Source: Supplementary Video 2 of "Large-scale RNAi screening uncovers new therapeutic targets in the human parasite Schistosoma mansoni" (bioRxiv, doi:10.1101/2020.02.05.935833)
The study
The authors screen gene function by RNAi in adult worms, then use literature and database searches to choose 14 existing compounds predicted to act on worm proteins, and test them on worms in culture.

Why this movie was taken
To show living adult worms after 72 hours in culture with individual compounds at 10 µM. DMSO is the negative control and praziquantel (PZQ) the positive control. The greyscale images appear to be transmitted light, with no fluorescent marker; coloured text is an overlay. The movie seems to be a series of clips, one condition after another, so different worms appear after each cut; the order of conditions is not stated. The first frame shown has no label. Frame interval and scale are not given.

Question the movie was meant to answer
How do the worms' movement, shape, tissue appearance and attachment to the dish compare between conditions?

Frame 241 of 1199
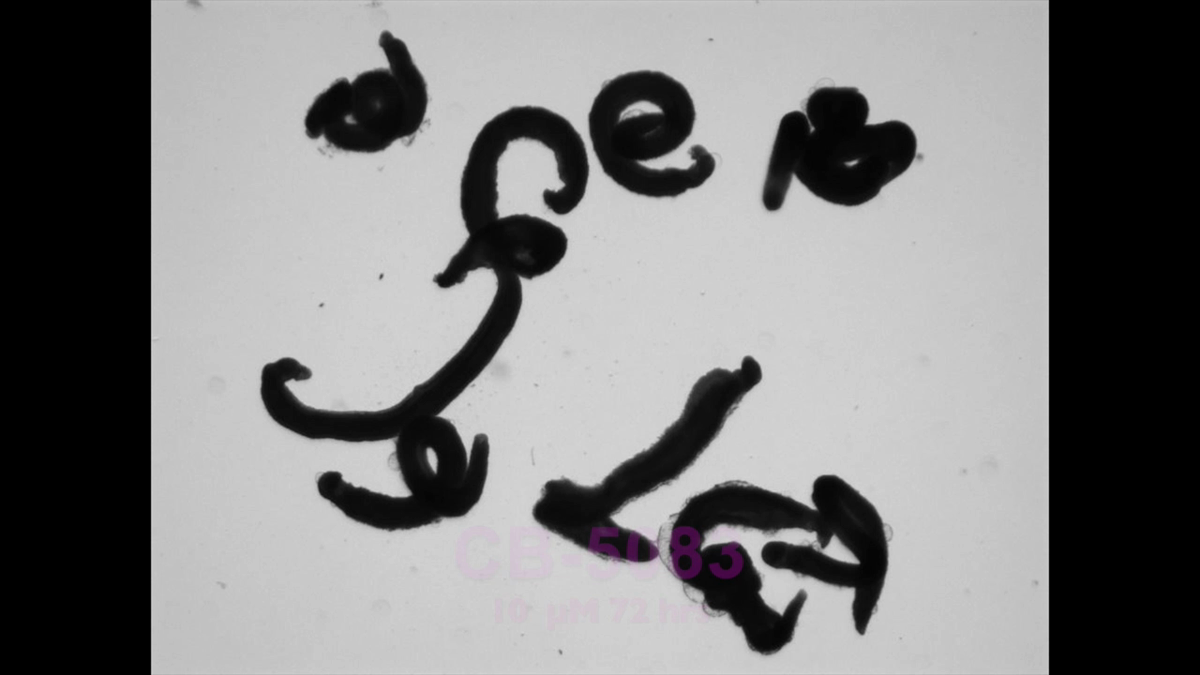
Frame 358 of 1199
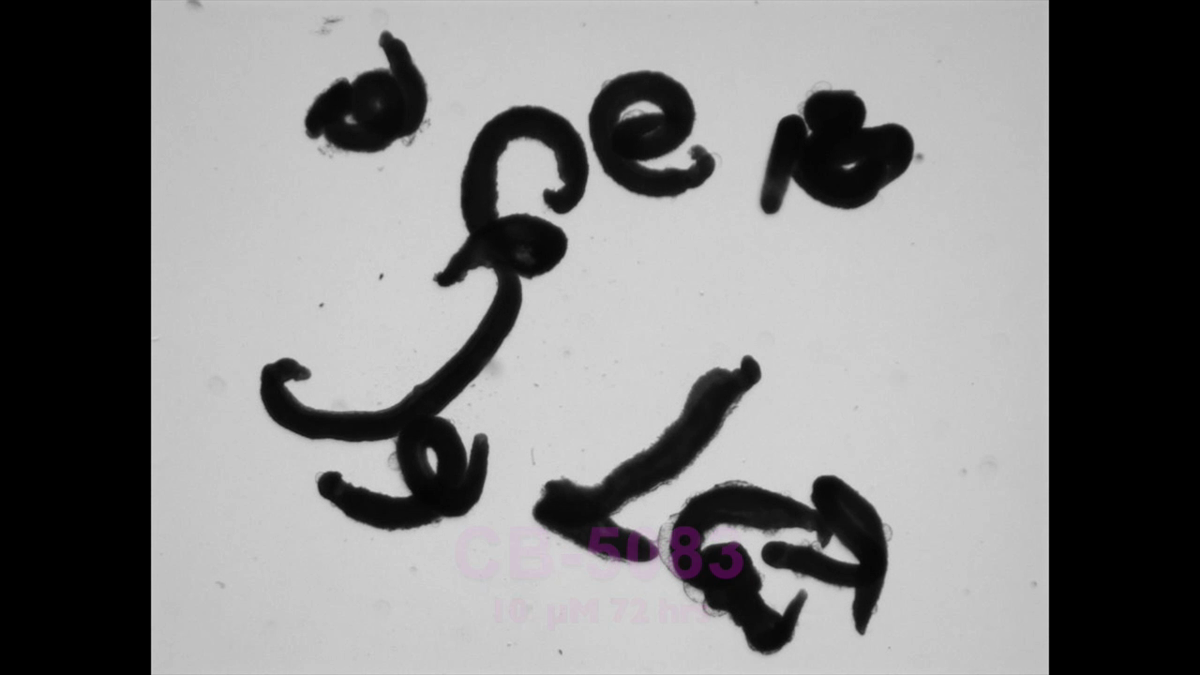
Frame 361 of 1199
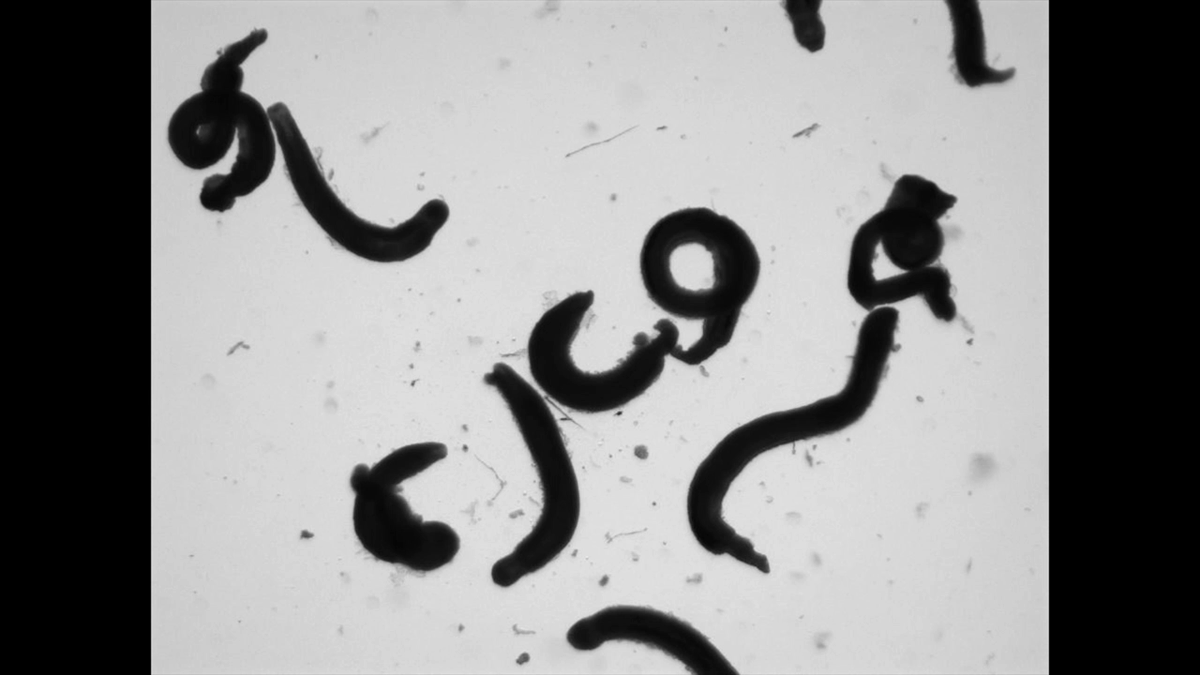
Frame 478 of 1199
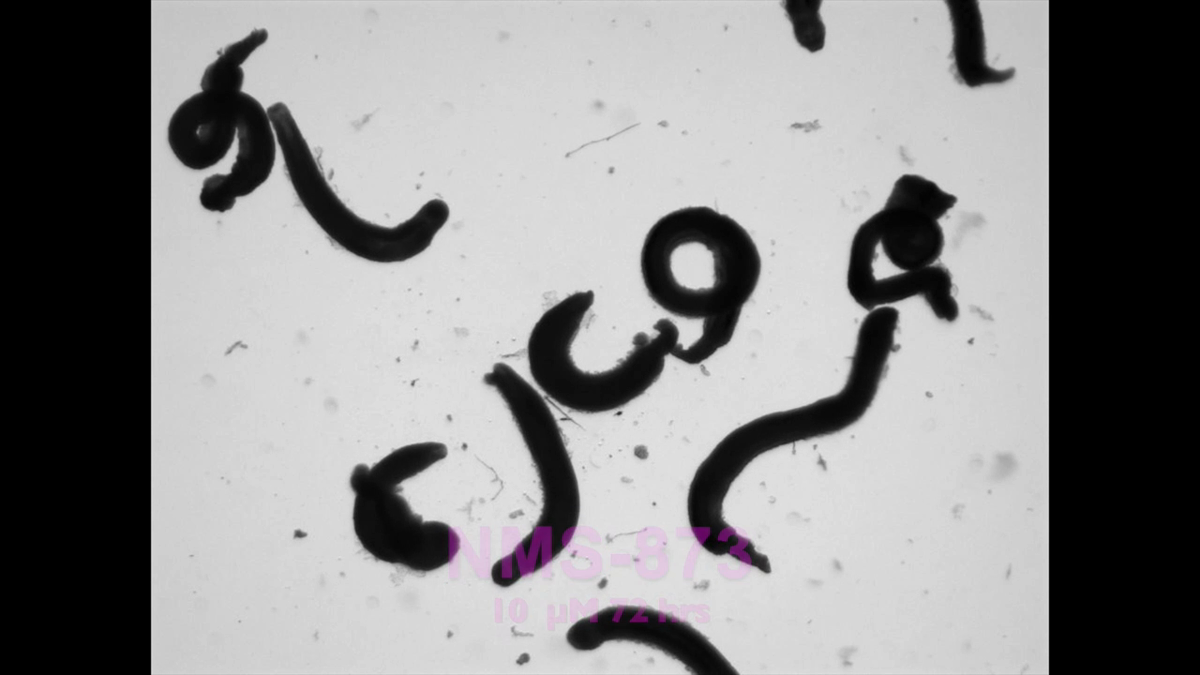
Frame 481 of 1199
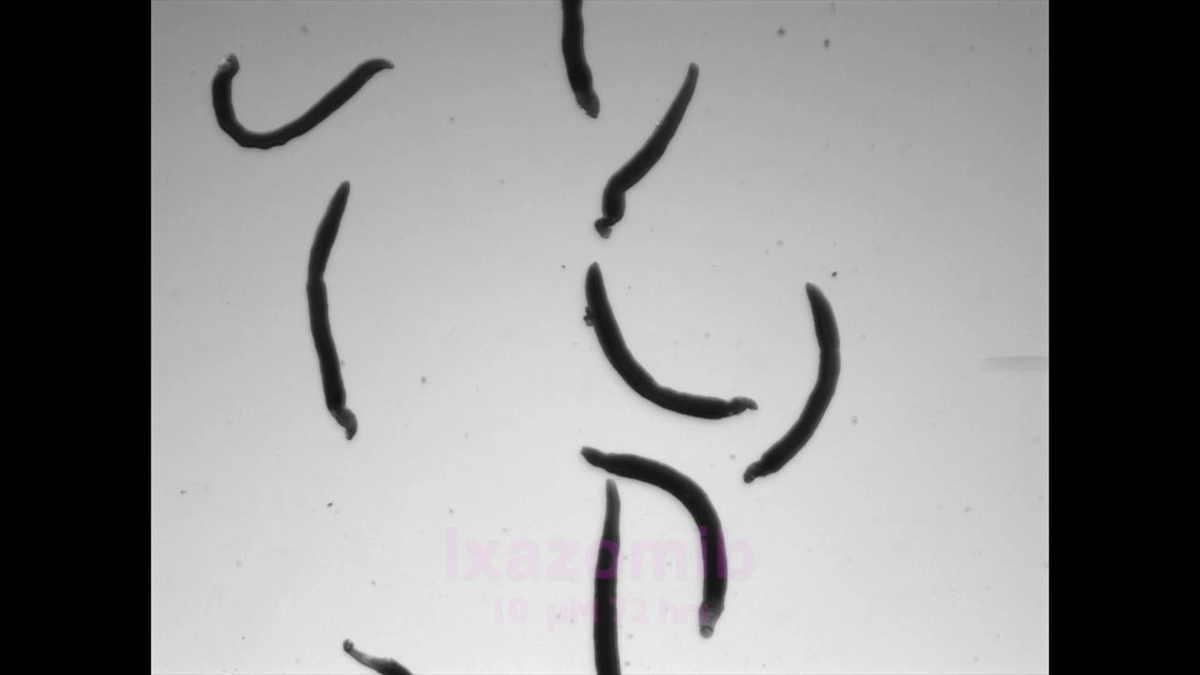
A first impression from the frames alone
P97 inhibitors silence the worms, but a proteasome inhibitor at the same dose leaves head muscle working. Seen: no CB-5083 or NMS-873 worm changes posture through its clip, whereas one ixazomib worm curls its head into a hook, another bends its head, and a worm entering the view bends its forebody. Known: p97 delivers many ubiquitin-tagged proteins to the proteasome and also has membrane roles outside degradation. Inference: in adult worms, losing p97 may be worse than blocking the β5 proteolytic site because those other roles fail too. Incomplete proteasome block, faster p97 drug action or off-target effects are rivals.

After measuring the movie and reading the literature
Ixazomib worms still twitch; p97-inhibitor worms are still
After three days at the same dose, parasitic worms given either of two drugs that block the protein p97 show no active movement and have damaged skin, while 3 of 9 worms given a drug that blocks the protein-shredding proteasome still move the head or front of the body; this small difference does not show that p97 matters for reasons beyond protein breakdown.

The tests that the proposed mechanism needs are missing: no ixazomib dose or time series, no proteasome activity, no ubiquitin quantification across drugs on one blot. The one genetic comparison available goes against it. What remains is a confirmed but small observation.

Adult schistosomes after 72 hours in 10 µM CB-5083 or NMS-873, two p97 inhibitors, show no active movement: none of 6 and none of 6 segmented objects. With the proteasome inhibitor ixazomib, 3 of 9 visible worms clearly deform: one curls its head into a hook, one bends its forebody while sliding, one retracts its head. The clips are not frozen and the dish does not drift. The contrast is not clean: the other six ixazomib worms mainly drift in a common direction, most of their shape residuals overlap praziquantel, and the lowest overlap the highest NMS-873 values. Ixazomib sweep is about a fifth of DMSO and close to thapsigargin. The p97 stillness repeats at 1 and 5 µM in a second movie; ixazomib appears in no other movie.

So the difference is between dead and almost paralysed worms. The source paper plots it: Fig. 3a has ixazomib just above zero and both p97 inhibitors at zero, and the text puts p97 drugs among the most potent and says they kill. Only the twitching heads are not described in the passages read.

Ten micromolar is about 60 and 11 times the motility EC50 of CB-5083 and NMS-873, with no value for ixazomib. NMS-873 also disturbs mitochondria independently of p97 in human cells, untested in worms. K48-ubiquitin rises with both classes, on different blots. In mice, no worms were recovered after either p97 RNAi (8 transplants) or proteasome psmb2 RNAi, and many proteasome-subunit knockdowns yield degenerate worms in culture, although the text singles out p97 for death. Detachment does not sort by target: at day 1 NMS-873 worms were mostly attached, ixazomib worms mostly not. Thapsigargin, which does not raise ubiquitin conjugates, and tao RNAi leave similar movement.

In favour of the mechanism: two unlike p97 drugs agree, CB-5083 is near-still even at 1 µM, and p97 does have roles outside degradation. I put relative dose, timing or off-target toxicity at about 75%, and a special p97 role at under 10%. The cause is untested. The finding is largely in the source paper and of low interest.

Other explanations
(1) p97 has essential non-proteasomal roles, so its loss is worse (the first reader's view). For: two unlike inhibitors agree; the paper uses p97(RNAi) as its example of death. Against: p97 RNAi worms were recovered from 0 of 8 transplants and proteasome psmb2 RNAi worms from none of the plotted transplants (legend n=10), so the outcome is equal; many proteasome-subunit knockdowns also give curled, degenerate worms. About 8%.
(2) Incomplete proteasome block. For: ixazomib chiefly inhibits β5 (established knowledge). Against: 2.5 µM already raises K48-ubiquitin. No activity assay. Part of the favoured group.
(3) p97 drugs simply act faster. For: CB-5083 worms were mostly detached at day 1. Against: NMS-873 worms were still mostly attached at day 1 while ixazomib worms were mostly detached. About 10% as sole cause.
(4) Artefact (frozen frames, stage drift, flow). Rejected for the three deforming worms, but passive drift explains much of the other ixazomib and PZQ motion. Under 3%.
(5) Residual movement common to failing worms. For: thapsigargin, which does not raise K48-ubiquitin, and tao RNAi leave similar movement. Against: PZQ and stk25 RNAi leave less. Overlaps with the favoured group.

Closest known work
Nearest: the source preprint 10.1101/2020.02.05.935833 (opened, text and figures). Same drugs, dose and time; plots the same ordering and says the p97 inhibitors kill. Left as new: only the by-eye detail that 3 of 9 ixazomib worms still move head or forebody.
PMC12415213 (opened, passages): CB-5083 and NMS-873 kill adult worms; p97 has roles outside degradation; two other p97 inhibitors act without K48 build-up, possibly through another target; says bortezomib can kill schistosomes. No ixazomib comparison in the passages found.
PMC5595316 (opened, passages): MG-132 50 µM for 24 h damages tegument; cites earlier work in which treated worms did not die. Another drug, shorter time, no p97 arm.
PMC9024726 (opened, passages): NMS-873 alters metabolism independently of p97 in human cells; CB-5083 does not. Not worms.
The bortezomib worm study cited as reference 14 of the source was not found and was not read.

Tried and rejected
Raw pixel change was rejected as a movement score because detached ixazomib and PZQ worms drift; replaced by residual after rigid alignment. Label pixels inflated residuals in a check, so the crop was tightened and the strip below was tested with the label constant. 'Head muscle' as a specially spared tissue was not sustained: the top worm's forebody bends too, and thapsigargin and tao RNAi worms also move. Fast action of p97 drugs as sole cause was weakened by Fig. 3b day 1. The head-end control for NMS-873 in a check was uninformative because the mask filled to a fixed rectangle. Thick patches in the PZQ residual map (up to 12 px) come from an object cut by the crop edge and are not read as active movement, though I did not prove this.

